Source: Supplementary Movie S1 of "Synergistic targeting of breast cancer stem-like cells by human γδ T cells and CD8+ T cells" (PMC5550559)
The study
The authors use sorted CD44hi CD24lo cancer stem cell-like (CSC-like) cells from ras-transformed human mammary epithelial (HMLER) cells, and test in culture how human CD8+ T cells and γδ T cells respond to them.

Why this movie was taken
It is the condition without pre-treatment of the targets, filmed alongside two movies with pre-treated targets. Adherent CSC-like cells, transduced to express influenza matrix protein FluM1 as a surrogate tumour antigen, were plated overnight on fibronectin. FluM1-specific human CD8+ T cells loaded with the calcium dye Fura-2 were then added. The grey image shows all cells; the colour overlay reports T-cell intracellular calcium as the 340:380 nm ratio. No colour key is given; blue as low and red as high is the usual convention, but is not stated. Single field, one illumination every 10 s, played at 12 images per second; no clock or scale bar. Acquisition timing is counted from when T cells enter the focal plane.

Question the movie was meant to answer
How does calcium in the T cells behave over time among these targets, and what, if anything, happens to the target cells?

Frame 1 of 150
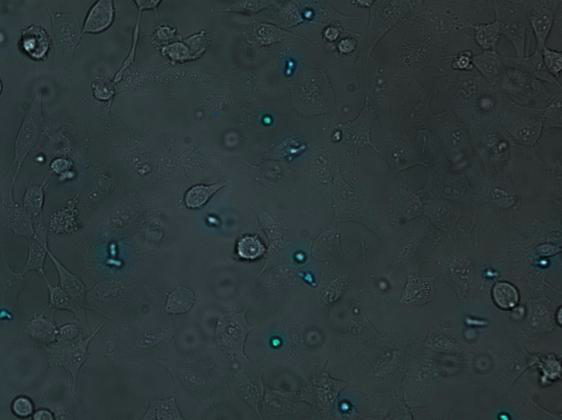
The system pairs hunters with a carpet of possible prey. CSC-like mammary cells carrying FluM1 adhere to fibronectin, most spread so thin that only nuclei and faint edges show. Much smaller Fura-2-loaded CD8+ T cells have just settled among them. In CD8+ T cells generally, a receptor that binds its peptide on MHC class I triggers IP3-driven release of calcium from the ER, and emptied stores then open Orai channels in the plasma membrane. The sustained rise helps the cell stop, polarise and release perforin and granzymes. The movie therefore tests whether untreated targets display enough FluM1 peptide to start this chain, and whether any die afterwards.

At this point most T cells appear to be near resting calcium, assuming the conventional ratio scale. Several are already elongated, which suggests they are polarised and crawling, while a few compact, round ones have a moderately higher ratio. Those could be early responders or newly landed cells; one frame cannot distinguish them. Because the targets spread so thinly, even T cells that look isolated may be touching one. Some larger, presumably tumour cells are already rounded or rough-surfaced, probably from poor attachment, division or stress, so they form the baseline against which later killing must be judged.

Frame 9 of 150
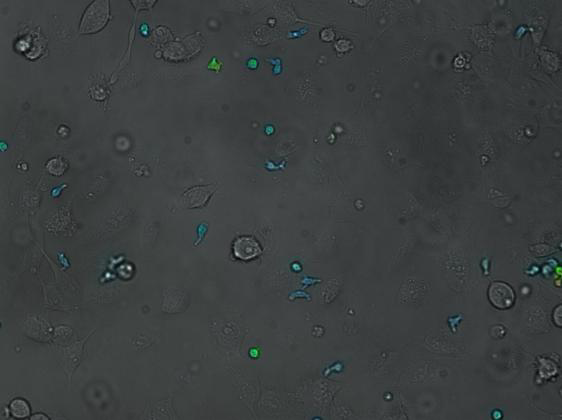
The T cells are still landing and starting to search, and calcium signalling has begun in only a few of them. Over about 80 s, one cell that settled beside the clustered tumour cells near the top went from a low ratio to clearly raised within roughly 20-40 s, while its elongated body became angular. That pace fits store release followed by Orai entry, probably after receptor engagement with a thin target beneath it, though adhesion could contribute.

Other cells behave differently. The T cell below the teardrop-shaped target rose briefly, then fell back as it lengthened, suggesting a contact too weak or short to sustain signalling. Two round cells have held a moderate ratio without polarising, and the lower one has now risen further, so recent landing alone does not explain the signal. Most others crawl and change shape at low ratio, as expected of scanning. The focus sharpened early, making the first ratios less reliable. No target shows new blebbing or lysis.

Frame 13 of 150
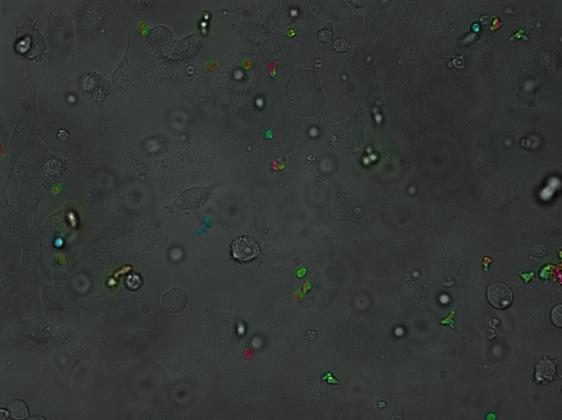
Calcium rises in nearly all the T cells at once. Over about 40 s the share of Fura-2-loaded cells at a low ratio falls from roughly four in five to about one in eight, with a short stagger: the crawler near the clustered tumour cells and one in the centre rise first, others follow 10-30 s later, and the lower round cell reaches a high ratio after its earlier moderate hold. Several crawlers become shorter or more angular, consistent with the stop signal that Orai-fed calcium entry gives in T cells.

FluM1 recognition on thin targets beneath them may contribute, but cells that had scanned quietly for a minute or more fire within the same half-minute, which is more synchronous than independent receptor encounters should be. A shared cause is at least as likely: many new cells are drifting in above the focal plane, so fluid disturbance may contribute, and their out-of-focus light plus the darkening background could bias the ratio. Against a purely optical shift, the T cell below the teardrop-shaped target and a newly landed cell stay low. The targets show no clear blebbing or lysis, as expected so soon after signalling begins.

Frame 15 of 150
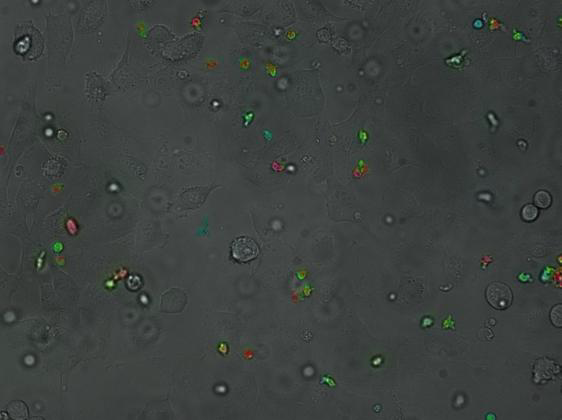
A second wave of T cells is reaching the targets, and the cells already there are keeping their calcium raised. The small round T cell that had stayed low at the left now climbs stepwise to an intermediate ratio over about 20 s, consistent with store release passing into Orai entry after a delayed contact. Most earlier responders hold a raised ratio, though one below the clustered tumour cells eases back, so the signal is not uniform. The background has brightened again without the ratios collapsing, which weakens the optical explanation for the earlier rise.

Several arrivals, including a small central cluster, already read high as they come into focus. Contact may have triggered them within seconds, or their calcium may have been raised before landing; defocus makes their first values unreliable. The T cell below the teardrop-shaped target still stays low.

Two large round cells without Fura-2 signal have sunk into focus. They are probably loose tumour cells, not attached targets rounding up. No adherent target shows new blebbing or lysis.

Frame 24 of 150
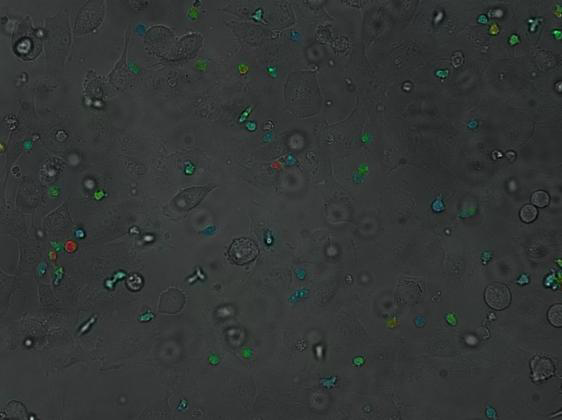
Calcium is falling in most of the T cells that had been raised, so the first response looks transient. Over about 90 s the pair beside the bright round cell steps down from high to low, and the small central cluster does the same. Calcium extrusion through PMCA and reuptake by SERCA outpacing a waning Orai entry would fit this pace, probably because contacts are too weak or brief to keep stores empty.

The decline is shared widely, though, as the rise was, and the background darkens again with it. The same landing, flow or background influence that may have driven the collective rise could therefore explain part of its ebb. Optics alone cannot explain everything: the compact oval cell at the left stays mostly high despite one dip, and a mid-field cell falls, then rises again, as in intermittent signalling. Sustained contact or cell damage could explain the former.

Several newcomers lose ratio within 20-40 s of focusing, and one elongates as if starting to crawl. Targets show no clear new blebbing or lysis.

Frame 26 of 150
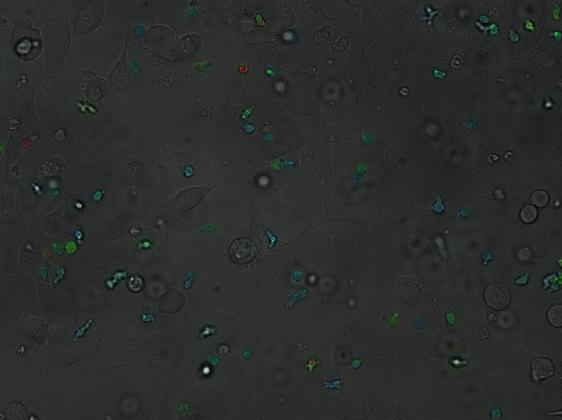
Calcium signalling in the T cells has now separated into individual, out-of-step responses. Over 20 s, the round cell near the left edge jumps from low to high within 10 s and stays there, and two cells near the top also climb. The long-quiet T cell below the teardrop-shaped target rises modestly while staying elongated. Meanwhile a mid-field cell and the compact oval cell at the left both fall to intermediate ratios. That oval cell's fall makes irreversible damage, which I raised earlier, less likely.

Opposite changes under the same illumination argue against one shared optical or flow cause, and fit each cell's own balance between store release with Orai entry and calcium clearance. Weak or intermittent receptor contacts probably drive this, but some fluctuation could be antigen-independent.

Newcomers differ too: a branched one lengthens at a low ratio, while another comes into focus already high, perhaps still inflated by defocus. The spiky round tumour cell and the attached targets show no new blebbing or lysis.

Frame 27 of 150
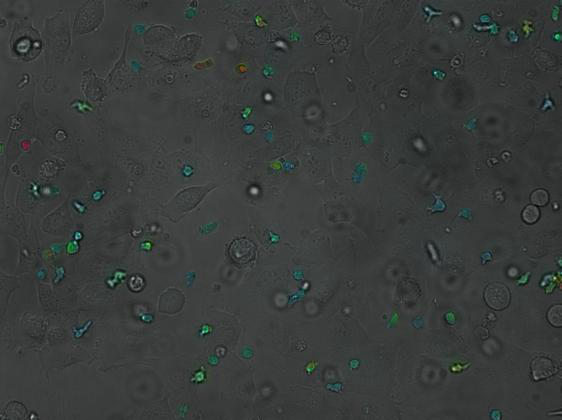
The T cells keep signalling out of step, and one just below the clustered tumour cells now fires sharply. Within 10 s it goes from a moderate to a high ratio while staying elongated, fast enough for store release with Orai channels opening behind it, probably after renewed receptor engagement, though a spontaneous spike would look the same. Its neighbours ease down from high or moderate levels, while a small group at the right edge climbs, so a shared cause is again unlikely even though the background brightens. The round cell near the left edge holds its high ratio.

Shape and calcium are not tightly coupled. A mid-right T cell changes from round to angular with thin protrusions at a low ratio, so adhesion and spreading alone need not raise calcium. Newcomers differ as well: one settles branched and low, others moderate or high, those first values being provisional because of defocus. The attached targets show no new blebbing or lysis.

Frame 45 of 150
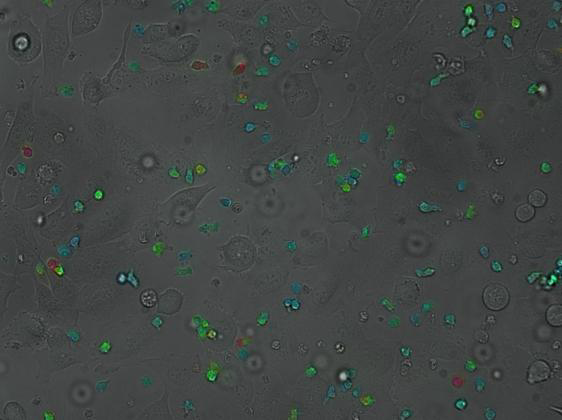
The T cells now split into a sustained minority and a fluctuating majority. The two cells beneath the clustered tumour cells and the round one near the left edge stay high for about three minutes, so my reading of a transient response does not hold for all of them. Such a plateau needs continued Orai entry, probably from a lasting target contact. The upper pair stays angular or elongated, as live, adherent cells would; for the round one, leaky membrane remains possible.

Many more T cells have landed. One in the mid-right area lands branched at an intermediate ratio, peaks about 30 s later, then falls back, as if store release was not sustained. A tailed neighbour crawls at low ratio throughout. Some newcomers gather in small groups, perhaps on a shared target or through T-cell adhesion, but with mixed ratios.

The spiky round tumour cell now looks flatter and more angular, probably spreading rather than dying. The teardrop-shaped target keeps its outline, and no attached target clearly blebs or lyses.

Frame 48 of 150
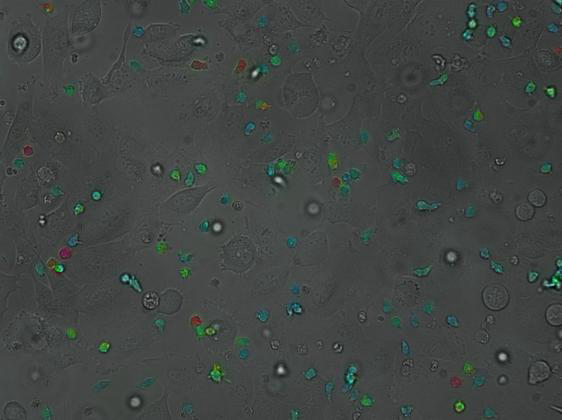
The T cells keep recruiting new responders one at a time, while others switch off. Near the left edge, a low-ratio cell jumps to a very high ratio within about 10 s and holds it for the next 10 s. Its neighbour eases from its peak, and another beside it stays low. In the lower-centre group, one cell also rises sharply and stays high for at least 20 s. These steps fit rapid store release with Orai entry following, probably from receptor contact, although membrane leak could explain the compact, very high cell.

In the central group, one cell peaks and eases within about 30 s, and a close neighbour first falls, then fires as the other declines. They may be sampling the same target, but each keeps its own timing. Other cells drop to low ratios while remaining attached, as calcium clearance outpaces entry.

The pair beneath the clustered tumour cells and the round cell nearest the left edge keep their plateaus. Attached targets, including the teardrop-shaped one, show no new blebbing or lysis, so the calcium signals have no visible killing outcome yet.

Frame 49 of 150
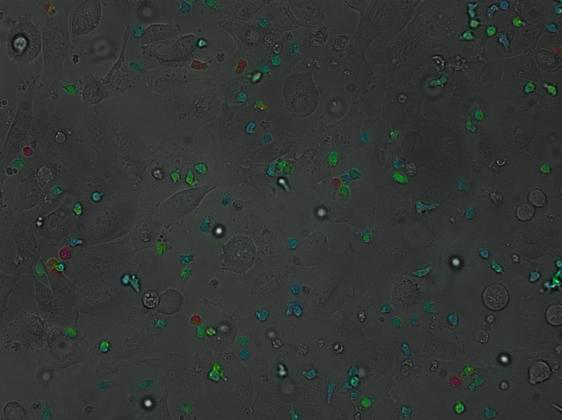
The T cells mostly hold their calcium state over these 10 s, with a few individual switches. In the upper right, two touching cells move in opposite directions: the higher one drops to an intermediate ratio while its low-ratio neighbour rises to about the same level. Such a rise could be store release after a new contact, and the fall could be clearance overtaking entry. With one step of evidence, spontaneous fluctuation is equally possible. An angular cell near the centre and one in the lower-centre group also ease down, while a cell near the right edge climbs slightly.

The background darkens, yet the pair beneath the clustered tumour cells and the very high cells at the left and lower centre stay high, so their plateaus are unlikely to be brightness artefacts. T cells are still arriving: one beside the clustered tumour cells comes into focus at a low ratio, so landing there does not immediately trigger a signal.

The teardrop-shaped and ruffled tumour cells keep their outlines, with no new blebbing or lysis.

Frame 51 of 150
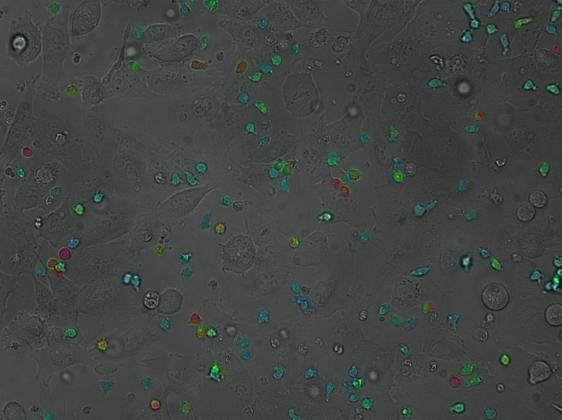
The T cells produce a burst of new calcium rises, both in settled cells and in some that are just landing. In the central group, the cell touching a high-ratio neighbour goes from moderate to high over 20 s, and the cell above them rises from low to moderate. A round cell just right of the ruffled tumour cell jumps within the last 10 s, at the pace of store release. Shared contact with a target displaying FluM1 could recruit adjacent cells, though neighbours do not always agree: in the upper-right pair one fires as the other falls.

Two arrivals, one below the teardrop-shaped target and one near the lower edge, come into focus at moderate ratios and then climb. This favours triggering at or soon after landing, although residual defocus could contribute. Others settle low, one with a tail, so landing is not sufficient.

The trio beside the teardrop-shaped target eases down as the background brightens, arguing against a purely optical rise. Attached targets show no new blebbing or lysis.

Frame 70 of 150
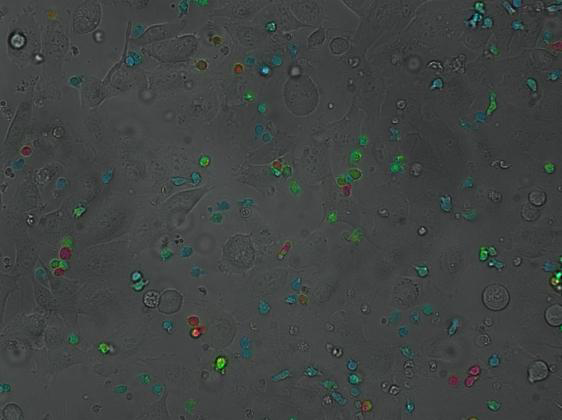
Calcium signalling in the T cells consolidates into local hotspots over about three minutes, while many other cells scan at low ratio. The T cell beside the ruffled tumour cell lost its first rise within 30 s, fired again within the next 30 s, and then stayed high for about two minutes while elongating. A brief spike preceding a plateau suggests store release that only later gained steady Orai entry, probably through a firmer contact. One member of the central-left group also becomes persistently raised at the edge of a thin target, and more neighbours signal in the lower-right group, perhaps on shared targets.

The lower-centre pair drops to moderate ratios together and then recovers, while the left-hand plateau persists. That fits interrupted signalling better than a field-wide artefact or permanent leak in the pair.

The smooth, rounded target body bordering this pair was there before these T cells signalled and keeps its outline, so several minutes of intermittent high calcium beside it have not visibly injured it. The teardrop-shaped and ruffled targets also remain intact.

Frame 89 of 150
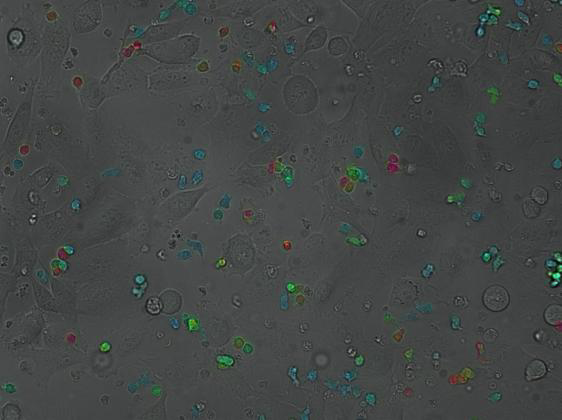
The T cells now move in greater numbers into sustained calcium signalling, particularly along the clustered tumour cells, where two low-ratio regions become high. At the lower tip of this cluster, one cell climbs from low through moderate to high over about two minutes and then holds. Higher up, cells on a tumour-cell process spike, partly recover, then rise again together. This fits Orai entry strengthening as contacts mature, probably on targets displaying FluM1.

The T cell right of the ruffled tumour cell rounds up within a minute yet stays high. That could be a stop and synapse, or a failing T cell. Another pair, right of centre, also reaches a lasting plateau, whereas a nearby angular cell peaks and falls within about two minutes as it lengthens. In the central-left group, the raised T cell at the edge of a thin target returns to high after an easing.

The lower-centre pair loses its plateau, so its signalling is reversible, and the smooth target beside it keeps its shape. The thin target at the central-left group is still smooth as well, so sustained calcium comes before any visible target injury here.

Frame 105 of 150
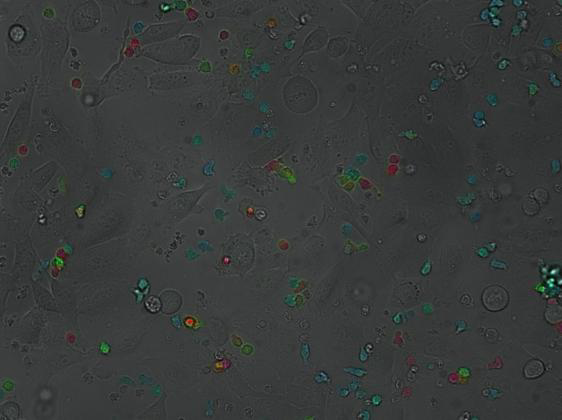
The T cells keep building sustained calcium signals, and the first visible response of an attached target appears beside one of them. Next to the central-left T cell that has been raised for most of the past seven minutes, a thin target that was smooth at about frame 90 pulls in along the margin nearest the T cells and becomes rough and beaded over the last 100 s or so. Its roughened area about triples while the teardrop-shaped and ruffled targets do not change, so a focus shift is an unlikely explanation. Early injury from granules released at that contact would fit, but nothing here reports release, and ruffling remains possible this early.

Elsewhere, some T cells that had switched off signal again. In the lower-centre area, two sites climb from moderate to high over about a minute or more, and fine fibres now radiate from one of them, perhaps left by a thin target shrinking underneath. A T cell at the left margin of the ruffled tumour cell and one at the top edge also become high, as if Orai entry resumes when contact is renewed or strengthened.

The T cell at the lower tip of the tumour cluster dips for much of this interval before rising again, while the pair right of centre remains high. A tailed lower-right cell keeps reshaping despite intermittently high calcium, so high calcium need not impose a lasting stop.

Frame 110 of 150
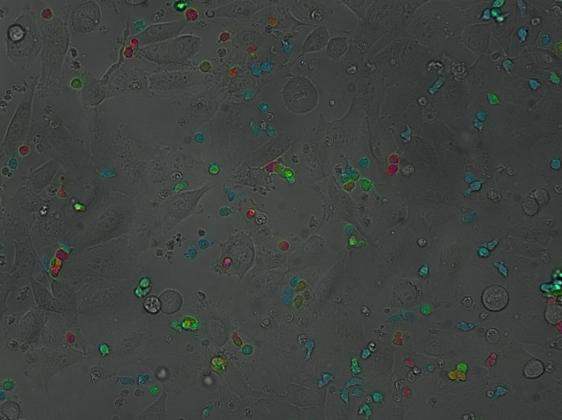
The T cells keep switching individually, with several recent plateaus now ending over 50 s. The two lower-centre sites that had climbed fall back to intermediate ratios, as does a T cell below the tumour cluster. One member of the group right of centre drops within about 10 s and stays lower, while the adjacent pair remains high. Such different fates side by side suggest Orai entry is being lost cell by cell, probably as contacts loosen, with PMCA and SERCA clearing the calcium.

Others switch on: a cell near the upper-left corner reaches a high ratio. Beside the teardrop-shaped target, a branched cell rounds up first and its ratio rises only at the last time point. It may be stopping at a contact, though one point could be a brief spike. Many right-hand cells still crawl and reshape at low ratio.

The thin target beside the central-left group keeps changing: its roughened, beaded area nearly doubles in these 50 s, while the T cell at its edge stays high. That strengthens the case for injury over simple ruffling, though the target is still attached and not lysed. By contrast, the ruffled target, still bearing its own high-calcium T cell, extends a pointed process, suggesting active spreading.

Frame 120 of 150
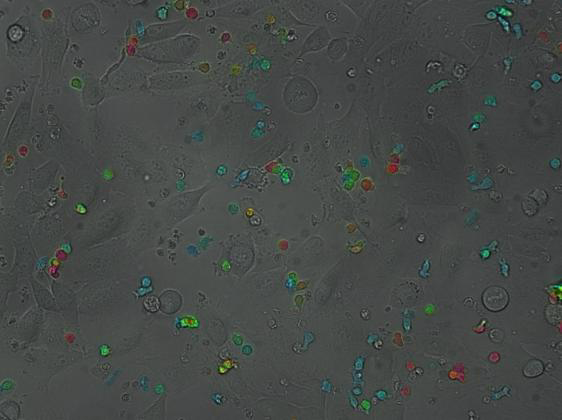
The T cells go from scanning to signalling within single encounters, and one target now rounds up beside a long-signalling T cell. The thin target at the central-left group draws in to a rounder body with a beaded rim. The T cell at its edge has stayed largely high throughout, whereas a low-ratio T cell crawls onto it only after the contraction began. The order fits a hit from the sustained contact rather than from the newcomer, although granule release is not reported.

At lower right, a low-ratio crawler moves toward a pale round cell, shortens, then jumps to a high ratio within about 20 s and holds it for at least 30 s, curved and compact. Stopping before calcium rises suggests that adhesion or weak contact came first and store release with Orai entry followed; whether the round cell or a thin target triggered it is unclear.

A second thin target, below the group right of centre, starts to look finely granular at the end of this interval, just after a T cell at its lower edge switches from a lower ratio to high. Other signals are brief: the late rise beside the teardrop-shaped target was only a spike. The T cell on the ruffled target steps down from high to intermediate, yet that target stays intact, so contact with a high-calcium T cell does not always injure within these minutes.

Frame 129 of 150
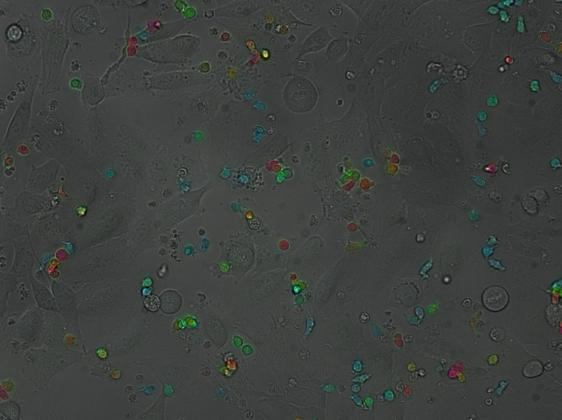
The T cells keep losing and regaining calcium entry while two targets deteriorate. Below the group right of centre, the second thin target turns granular across most of its surface: its roughened area about triples in 90 s, with a high-ratio T cell at its lower edge and high members in the group at its upper edge. Intact targets nearby do not change, so focus is an unlikely cause, and injury through one or both contacts is the likeliest reading. The central-left target is now compact and beaded. The T cells lying on it are low, but its long-signalling neighbour is still high at its side. Neither target has lysed.

The lower-right encounter proves short: that cell lengthens and falls from high to intermediate within about 30-50 s, as if its contact loosened and it resumed moving, while PMCA and SERCA cleared calcium. The rounded T cell right of the ruffled target drops within 20 s, stays lower for about a minute, then is high again at the last time point, so it is not failing irreversibly; spontaneous oscillation is possible.

New signals appear beside the tumour-cell process, where one cell joins the still-high pair, and among the right-hand crawlers, where two small compact cells become high while neighbours stay low. The ruffled and teardrop-shaped targets remain intact.

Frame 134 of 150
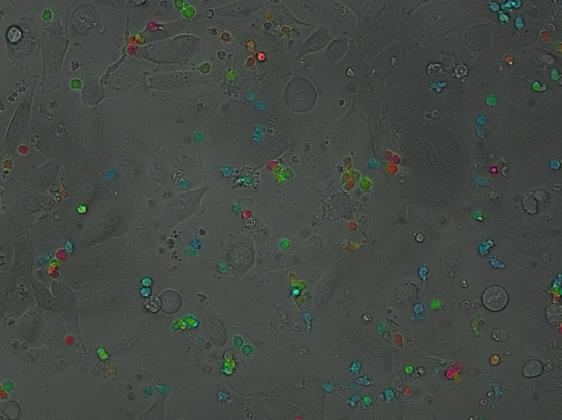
The T cells keep their calcium entry on a short, cell-by-cell switch. The round T cell right of the ruffled target falls from high to intermediate within 10 s and stays lower for the remaining 40 s, so its return to high was only a brief spike, probably as Orai entry weakened and pumps cleared calcium. Near the central-left group, a T cell against a small granular cell peaks, dips for about 20 s, then climbs back to high while staying in place. Repetition without detachment suggests oscillating store release and entry within one contact, so not every fall need mean a loosened contact, as I tended to assume.

The pair right of centre remains high, while members of the adjacent group flicker too fast to interpret. One low-ratio crawler at the right shortens and rounds within about 30 s without a calcium rise, so stopping alone does not trigger signalling.

The two injured-looking targets persist. The central-left one stays compact and beaded with a low-ratio T cell on it and the high one at its margin. The second, below the flickering group, is granular throughout and begins to draw in from its edges, with a high-ratio T cell still at its lower border. No lysis is evident, and the ruffled and teardrop-shaped targets are intact.

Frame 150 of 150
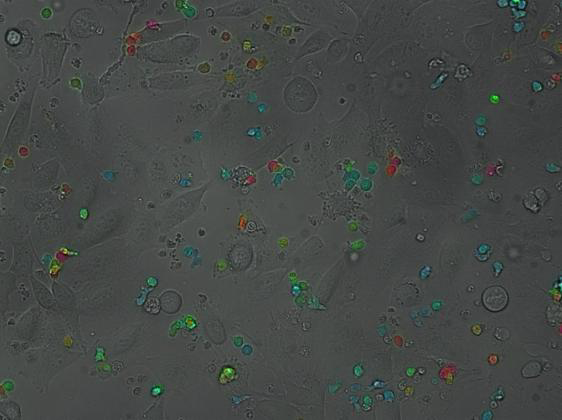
The T cells end the movie still divided, with calcium entry failing in some contacts and persisting in others. The group right of centre, which I called too flickery to interpret, falls to low-to-moderate ratios within about 80 s and stays there, while the adjacent pair holds its plateau; Orai entry probably lapsed as their contacts weakened. At the ruffled target's left margin, a T cell spikes late and eases within 30 s. Below it, a tailed crawler joins a small chain with only a modest rise, so joining neighbours does not ensure full signalling.

Killing of a few targets is now the likeliest reading, though unproven. The central-left target has contracted into a rounder, beaded mass, still linked by a thin process to the T cell that signalled at its edge before it changed; a second touching T cell becomes high only at the end. The granular target below the falling group has drawn in to a coarser, beaded patch. A third thin target, beyond the sustained pair, turns granular only in the last minute.

Two loose round cells at the right, which had been losing their smooth outline for several minutes, now bulge and crumple with no high-calcium T cell touching them, so some damage may be independent of killing. The teardrop-shaped and ruffled targets survive, with no unequivocal lysis.

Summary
FluM1-specific CD8+ T cells settle onto adherent CSC-like cells, scan them and raise calcium, probably when receptors meet FluM1 peptide on MHC class I. In T cells generally, ER store release and Orai entry raise calcium, and pumps clear it. At the start most T cells are low, assuming the conventional scale. At about 2 min nearly all rise within some 40 s, and this partly ebbs by 4 min. So shared a wave need not be antigen-driven; a similar one follows T-cell arrival in both movies with pre-treated targets. From then on cells signal out of step: some spike or oscillate, some stay low and crawl, and a growing minority holds plateaus, with the share of T-cell regions at the highest ratio rising from about 5% at 4-7 min to about 20% late on. High-calcium cells gather at hotspots, including the tumour-cell process, the central-left group and a pair right of centre. Most targets stay intact, but from about 16 min one central target retracts and rounds into a beaded mass beside a long-signalling T cell, from about 20 min a second turns granular and draws in, and a third follows in the last minute.

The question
Largely answered. T-cell calcium is neither uniformly sustained nor simply transient: it rises together (frames 9-15), partly falls (24), then diverges into low, intermittent and sustained cells (26-150). Without a colour key, levels are relative. Two or three targets in the field are probably killed or dying: the central-left one changes from about frame 96 and is rounded and beaded by 120-150; the one below the group right of centre is granular from about 120. Intact targets do not change over the same frames, so focus is not the cause. The same retraction and beading appears in several targets beside high-calcium T cells in the pre-treated movies. It remains short of proof, as no lysis is unequivocal and there is no death marker or T-cell-free control. On the same colour criterion, roughly 40-50% of T-cell regions are high in those movies at their peak against about 20% here, which suggests weaker triggering by untreated targets, but each is a single field.

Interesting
Calcium repeatedly falls and recovers in T cells that stay in place (frames 120-134). Weak antigen display could keep stores only intermittently empty within one contact, but migrating human T cells also show spontaneous, Orai1-linked calcium signals without antigen (PMC5747518). I am moderately sure of the pattern, less of the cause. Titrate peptide, block MHC class I or Orai, and track single cells.

Stopping and calcium are loosely coupled: one crawler shortened before its rise (by frame 120), another rounded without one (by 134), and a tailed cell reshaped despite high calcium (by 105). Adhesion may arrest cells before receptor signalling. I am fairly sure of the uncoupling. Test with LFA-1 blockade and antigen-negative targets.

High calcium at a contact precedes injury but does not guarantee it. The central-left target held a raised T cell at its edge for about six minutes before retracting, while the ruffled target survives several minutes beside a high-calcium T cell and the smooth lower-centre target survives a much longer, interrupted contact. Unbroken signalling, contact quality or target resistance could decide the outcome; with so few targets, confidence is low. Film longer with a caspase reporter, a membrane-permeability dye and a degranulation marker, with and without T cells.

